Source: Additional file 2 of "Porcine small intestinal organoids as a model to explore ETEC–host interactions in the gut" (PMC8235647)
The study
The authors grow organoids (enteroids) from small intestinal crypts of 6- to 10-week-old piglets in Matrigel, and test how they respond to enterotoxins of enterotoxigenic E. coli (ETEC), a cause of diarrhoea in piglets. Early, simple enteroids are spheroids: an epithelial layer around a fluid-filled pseudo-lumen.

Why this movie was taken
It belongs to an assay that follows the size of single enteroids over time. One spheroid, 6 days after passaging, was given guanylin (10 µM), a gut peptide whose action the ETEC toxin STa mimics, used as the positive control. The caption says the spheroid is from duodenum; the main text cites this file while describing jejunal enteroids, so the segment is not fully certain. Single panel, greyscale transmitted light, no fluorescent marker. Live imaging at 37 °C, one image every 10 min, clock printed from 0 to 120 min (13 frames). The frame marked 120 min is black, with only clock and scale bar. Scale bar 100 µm.

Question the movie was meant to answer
How do the size and shape of the spheroid and its epithelial layer behave over two hours with guanylin?

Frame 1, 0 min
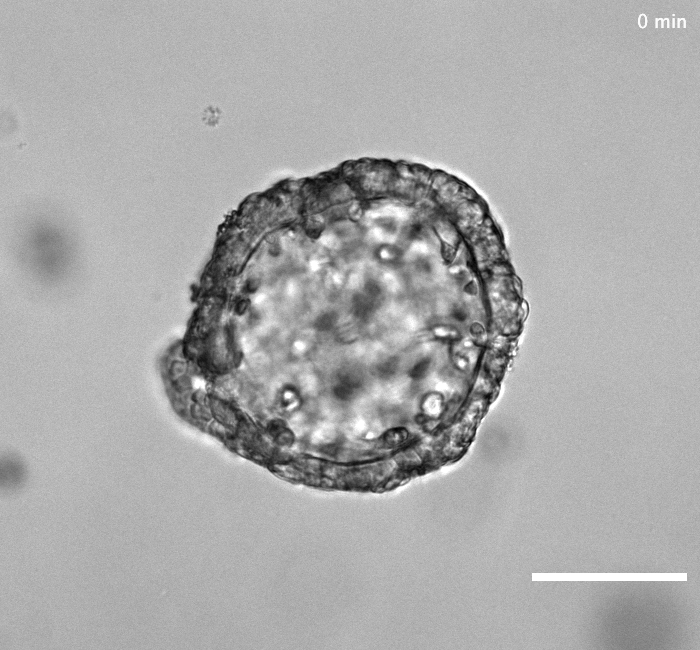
This spheroid is a closed shell of porcine intestinal epithelium, a single layer grown from crypt cells, with its basal side facing the Matrigel and its apical side facing a sealed pseudo-lumen. Tight junctions let the layer hold whatever fluid it secretes, so lumen volume reflects the balance between ion-driven secretion and absorption or leak. In intestine generally, guanylin, like STa, activates guanylate cyclase C; the resulting cGMP promotes CFTR-dependent chloride and bicarbonate secretion and restrains NHE3-dependent sodium uptake, so water follows into the lumen (PMC6091576). The experiment asks whether that shift inflates the shell and stretches its wall. One complication is that the receptor is mainly apical, although basolateral receptor has also been described (PMC10458898), whereas peptide added to the medium arrives from the basal side, so access may limit the response.

At 0 min the spheroid is already about 215 µm across and holds a wide lumen, so it had accumulated fluid before any visible response. Its wall is not yet stretched thin: the cells are still tall, roughly 20–30 µm, bulging individually at the basal surface and meeting the lumen along a sharp apical line. A small lobe on one flank may be an early bud; a bright pocket at its base could be a narrow cavity of its own. Small dark clusters, probably old cell debris, already cling to the basal surface just above the lobe and on the opposite flank. Rounded bodies along the apical face and in the lumen are probably shed or extruding cells, a sign of normal turnover.

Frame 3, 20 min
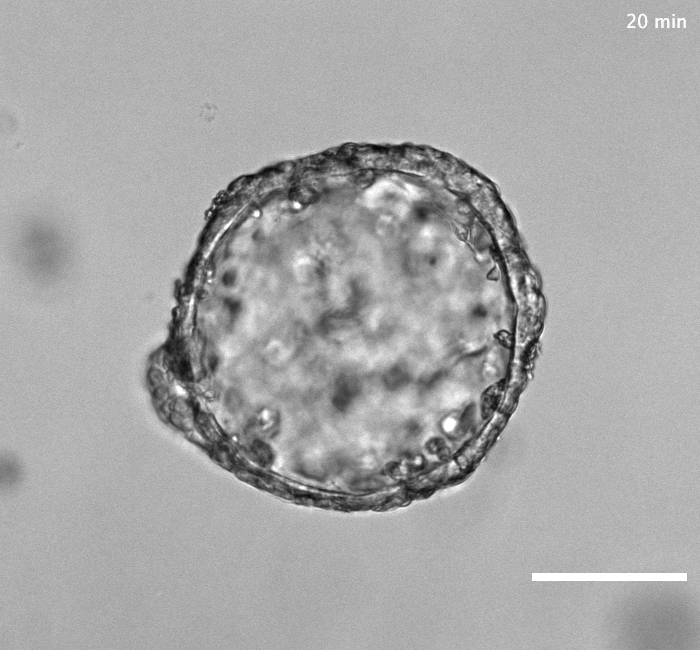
The spheroid is now secreting into its sealed lumen, and the epithelium stretches to accommodate the fluid. The shell has widened from about 215 to 240 µm, with similar gains in each 10-minute step, while the lumen has gone from roughly 170 to 207 µm across. If it is near-spherical, lumen volume has nearly doubled, a gain of about 2 nL.

The cells are being reshaped rather than multiplying: the wall has thinned to roughly 10–20 µm, the basal bulges have flattened, and estimated tissue volume is almost unchanged. The layer is not stretching evenly, since the upper wall and the flank lobe remain thicker. The apical border stays continuous, so the junctions are probably holding.

This speed fits activation of existing channels, probably cGMP-driven CFTR opening with water following, better than growth. If guanylin is the cause, limited access to its apical receptor has not prevented a response, but without an untreated spheroid here, spontaneous swelling remains possible.

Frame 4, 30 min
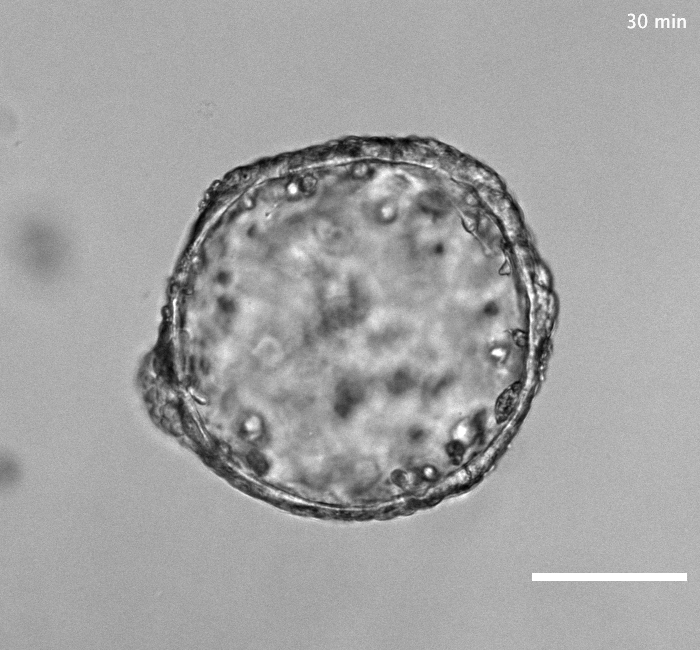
The epithelium keeps secreting, with no sign yet of a plateau. The shell widens from about 240 to 250 µm and the lumen from about 207 to 224 µm, so the lumen gains roughly 1.2 nL, close to the earlier average of about 1 nL per 10 minutes. Secretory drive is probably sustained, and wall tension is not yet noticeably opposing it.

The cells continue to trade height for area: the apical surface has grown by roughly 16%, while the lower wall is down to about 10 µm or slightly less. The upper wall and the flank lobe stay thicker. The lobe is carried outward, and the bright pocket at its base, still visible at 20 min, is nearly flattened away, so stretch in the main wall is probably pulling the lobe shut instead of opening it into the lumen.

An oval, granular cell on the lower flank stands about 10 µm into the lumen, as it did at 20 min, with a continuous apical line beneath it. Its steady projection while the wall moves outward fits a cell still attached, perhaps extruding with the layer sealed behind it, though an already shed cell resting on the surface would look similar. Continued swelling argues against a major leak.

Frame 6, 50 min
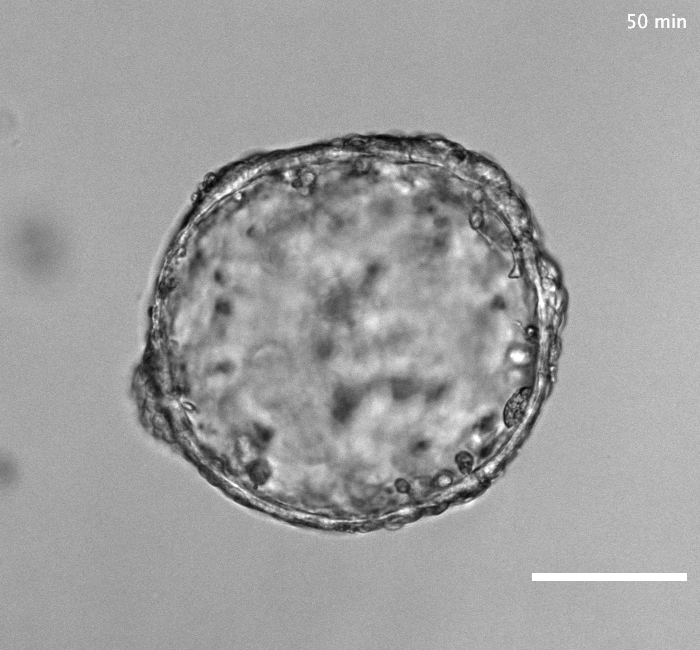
The epithelium is still secreting, but net filling has slowed. Over 20 minutes the shell widens from about 250 to 263 µm and the lumen from about 224 to 236 µm, a gain near 1 nL, or roughly half the earlier rate despite the larger secreting surface. Most of the enlargement comes before 40 min. Rising wall tension or Matrigel resistance, a fading cGMP signal, or more leak or absorption could each explain this. The unbroken apical border and continued growth argue against gross rupture so far, but not against a small leak: in bile canaliculi, stretch raises leakage between cells without rupture (PMC13571819).

The layer yields where it is thinnest. The flank just above the lobe moves out about 8 µm at a thickness of only 8–9 µm, while the thick upper wall barely moves, so the main shell, leaving out the lobe, becomes slightly wider than tall. The lobe projects less because its neighbours catch up, which argues against active budding here.

The granular oval cell is carried outward with the wall and comes no further into the lumen, so it is probably still attached and not advancing through extrusion.

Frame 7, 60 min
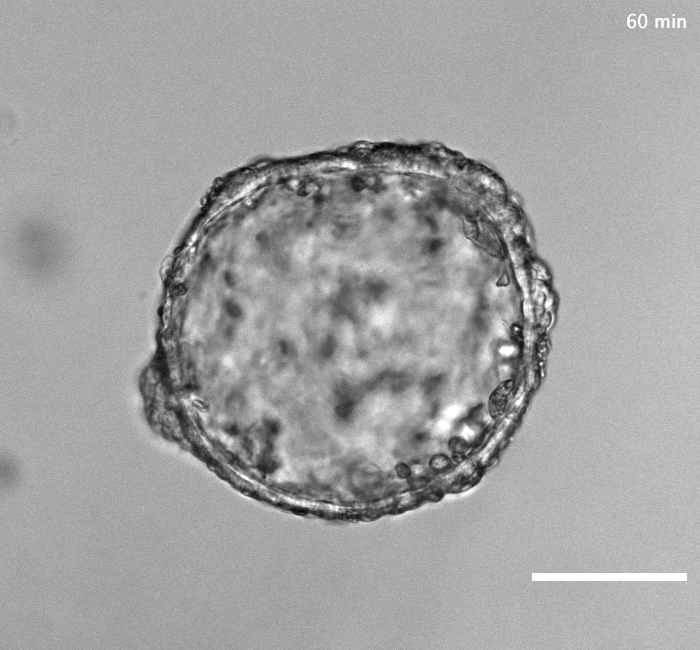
The spheroid now loses fluid faster than it secretes, and the released epithelium recoils. The shell falls from about 263 to 250 µm and the lumen from about 236 to 220 µm, a net loss near 1.3 nL, or almost a fifth of its contents. All sides of the main shell draw inward, so this is general deflation.

The stretched cells shorten along the wall and regain height: the lower wall thickens slightly, basal bulges return, and estimated tissue volume changes little. Elastic recoil would do this, and active contraction cannot be told apart from it here. On the thinned flank above the lobe, a clear, rounded bleb newly swells from the basal face beside a dark cell body lying in the wall, which may mark a cell in trouble or simply one relaxing. The lobe stands out more because its neighbours retract, and the granular oval cell moves inward with the wall, further evidence of attachment.

Loss this abrupt after filling probably reflects a leak, through tension-opened junctions or a small breach. Reduced secretion alone would not empty the lumen; rapid absorption remains possible. No gap is visible, but one could lie outside this plane or have resealed between frames.

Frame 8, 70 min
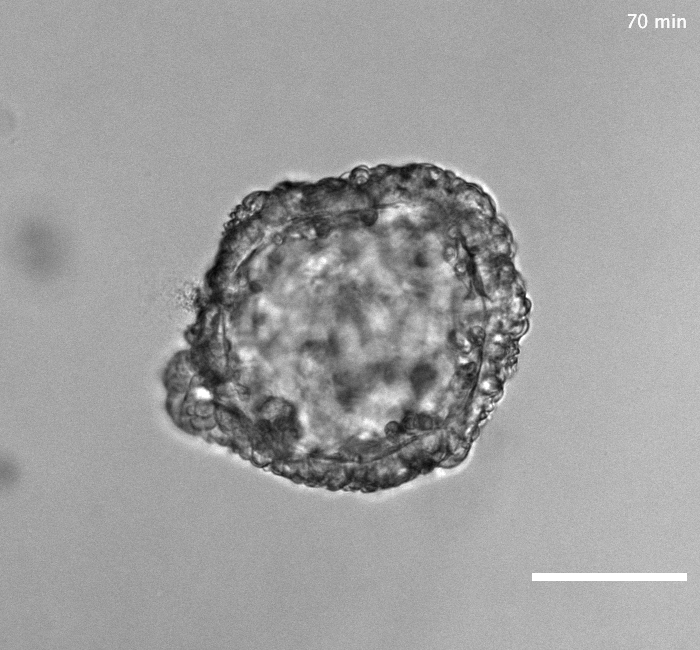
The spheroid is emptying, probably through a leak in its wall, and recoil or contraction of the epithelium drives the fluid out. The shell falls from about 250 to 213 µm and the lumen from about 220 to 164 µm, a loss near 3 nL, or nearly 60% of its contents, erasing the whole earlier gain. The lumen empties in one interval about three times as much as it had gained in any 10 minutes of filling, which makes absorption a weaker explanation, and the leak that began by 60 min has clearly continued or widened.

A small granular plume has appeared outside the wall just above the lobe, on the flank that had stretched thinnest and close to the bleb seen at 60 min. It may be lumen debris squeezed out through a failed junction or lost cell. However, it fills only part of the strip the wall has just vacated, and a dark cluster already clung to this flank at 0 min, so fragments of that cluster or of the bleb would look alike. No open channel is resolved.

Across the spheroid the cells regain height, to about 20–30 µm, and bulge basally while estimated tissue volume stays similar, so shape recovery, not widespread cell loss, explains most of the shrinkage. The apical border turns angular as tension drops, and the lobe stands out again, with the bright pocket at its base reopened.

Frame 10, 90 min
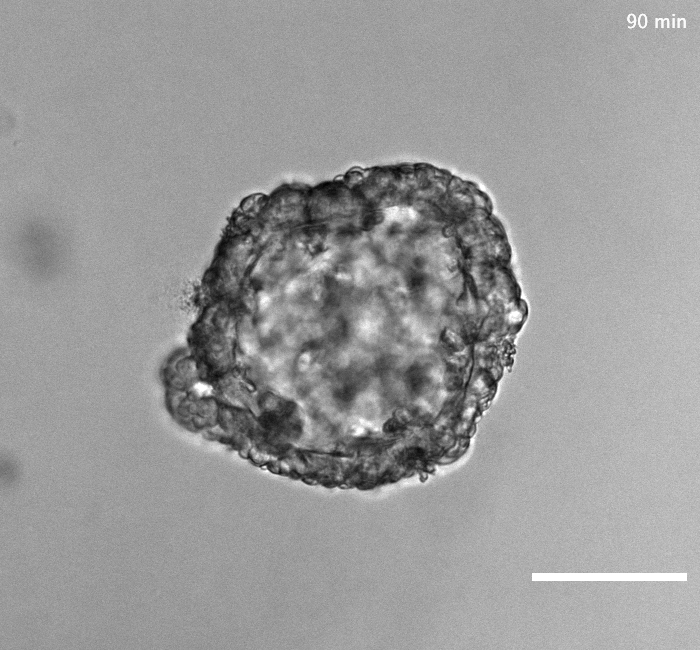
The epithelium first empties further, then seals well enough to refill, so secretion is probably still active. By 80 min the shell has fallen from about 213 to 197 µm and the lumen from about 164 to 130 µm, roughly half its contents. By 90 min they recover to about 210 and 150 µm, a gain near 0.6 nL, somewhat below the initial filling rate.

A leak that reseals explains this reversal better than a swing between absorption and secretion, though a slower, persistent leak is possible. In kidney-cell cysts inflated until they burst, the wall can also repair, though most then stopped inflating (PMC10997591). The plume beside the stretched flank follows the wall inward and out again and gains no material, so it is attached to the basal surface and nothing suggests continuing outflow there.

At the low point the cells form a wall about 30–35 µm thick, with deep clefts between broad basal bulges in the upper wall; refilling partly thins it and straightens the apical border. The layer thus remains a working epithelium that changes shape reversibly. A small bleb-like fragment appears on the lower wall at 80 min and persists, so minor damage elsewhere cannot be excluded; the granular cluster on the opposite flank was there from the start and is no sign of it.

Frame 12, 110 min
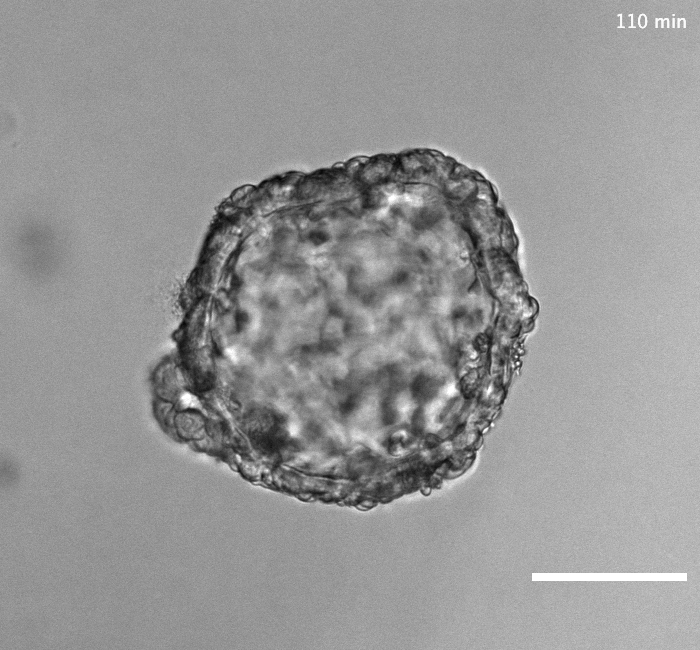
The epithelium keeps refilling its lumen, so the barrier is holding well enough for secretion to outpace leakage. The shell widens from about 210 to 232 µm and the lumen from about 150 to 182 µm. That is roughly 0.7 nL per 10 minutes, close to the 80–90 min rate but below the first filling; weaker drive or a small residual leak could explain the difference.

The cells flatten again, especially on the flank above the lobe, where the wall thins from just under 30 to 20 µm. They do not quite retrace the first filling: at about the outer size the shell had at 10 min, the wall looks a few micrometres thicker and its basal surface more bulged, so the cells may be slightly swollen or not fully relaxed, though the difference is near the limit of the tracing. The plume rides outward with the flank above the lobe and becomes smaller. Just inside it, the apical border converges on a sharp point, possibly a repaired site, though a fold would look alike.

This recovery strengthens the resealing explanation over lasting damage. The spheroid is again larger than at 0 min but below its peak, so start and end sizes alone would hide a full fill, leak and refill cycle.

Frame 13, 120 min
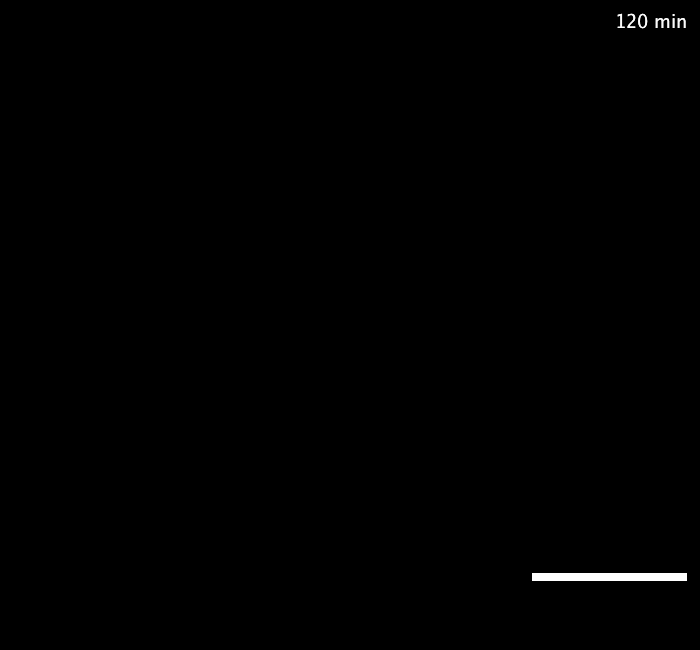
The epithelium's state at 120 min is unknown: the frame holds no specimen image, so it says nothing about survival, rupture or further filling. A companion movie of an ileal spheroid ends on the same kind of empty frame, so this is a property of the files and not an event in the culture. The last biological evidence is at 110 min, when the spheroid was still refilling behind a barrier that held well enough.

Had filling continued at about 0.7 nL per 10 minutes, the lumen would probably have reached about 195 µm by now, still roughly 40 minutes short of the 236 µm at which net loss followed. A second leak would therefore not be expected yet, unless the possibly repaired flank fails at lower tension.

Over the visible 110 minutes, the layer swelled and thinned, lost fluid and recoiled, then refilled, behaving as a stretchable, secreting epithelium. The ileal spheroid, given the same guanylin, widened steadily from about 222 to 297 µm over the same time without collapsing, so the collapse here is not an obligatory result of guanylin or of passing a fixed size. The cycle fits guanylin-driven secretion through guanylate cyclase C, but one spheroid without an untreated control cannot show that guanylin caused the swelling, nor whether the cycle would repeat.

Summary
This enteroid is a closed epithelial shell whose size reflects ion-driven secretion into a sealed lumen against absorption, leak and wall tension. Guanylin is known from other work to activate guanylate cyclase C, raising cGMP, promoting CFTR-dependent secretion and restraining NHE3 (PMC6091576); none of this is measured here. From 0 to 50 min the shell widened from about 215 to 263 µm, quickly until 30 min and then more slowly, as its cells flattened from roughly 20–30 to about 8–10 µm in the thinnest wall. Between 50 and 80 min it lost fluid, slightly at first and then abruptly, shrinking to about 197 µm while the cells regained height. A basal bleb at 60 min and a granular plume by 70 min, both on one thinned flank, are compatible with a breach there, though none was resolved. From 80 to 110 min the shell refilled to about 232 µm, so the barrier had probably resealed while secretion continued. Estimated tissue volume stayed within about 15% of its mean, which points to reshaping rather than growth or widespread cell loss; elastic recoil and active contraction cannot be separated. The black 120 min frame gives no evidence.

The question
The movie answers this partly. With guanylin present, the spheroid did not swell steadily: it filled (0–50 min), deflated (50–80 min) and refilled (80–110 min). It stayed roughly round when full and became angular with a thick, bulging wall when collapsed. The epithelium thinned and thickened inversely with lumen size. Compare 0, 30 and 50 min for swelling, 60–80 min for collapse, and 90–110 min for recovery. Size and shape are clear up to 110 min, but volumes assume a near-sphere seen in one plane. The paper's ileal spheroid, also given guanylin, swelled steadily from about 222 to 297 µm with no collapse, so the cycle is not a fixed response to the peptide. The 120 min outcome is missing, and without an untreated spheroid neither the swelling nor the collapse can be attributed to guanylin; intestinal organoids are also known to inflate and collapse spontaneously through CFTR-mediated secretion (PMC10997591).

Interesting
1. The shell may vent and reseal like a pressure valve. Fill, loss and refill are clear; a leak is likely but unproven. This resembles the burst–heal oscillator proposed for other lumens, although models also allow oscillation without rupture (PMC13571819). Luminal fluorescent dextran with faster 3D imaging would show an escape site, and CFTR or guanylate cyclase C inhibition should reduce filling and venting.

2. Failure may be local. The plume lies beside a flank that had thinned to about 8 µm by 50 min and blebbed at 60 min, but a dark cluster already sat there at 0 min, and the plume lies in the strip the retreating wall vacated and then moves with the wall. It may therefore be old debris or bleb remnants instead of expelled lumen contents. The ileal spheroid, with a smoother and more even wall, grew larger without failing, which suits a local weak point but is only one comparison. Confidence is low to moderate; image junction and membrane reporters with a death dye across many spheroids.

3. The upper wall and lobe resisted thinning, and the bright pocket at the lobe's base closed as the main wall stretched and reopened when it relaxed. This is clear, but whether the pocket is a lumen, and whether these regions are stiffer, more crowded or an early bud, is a guess. Map actomyosin, cell density and LGR5 or Paneth-like markers, then relax myosin and repeat.

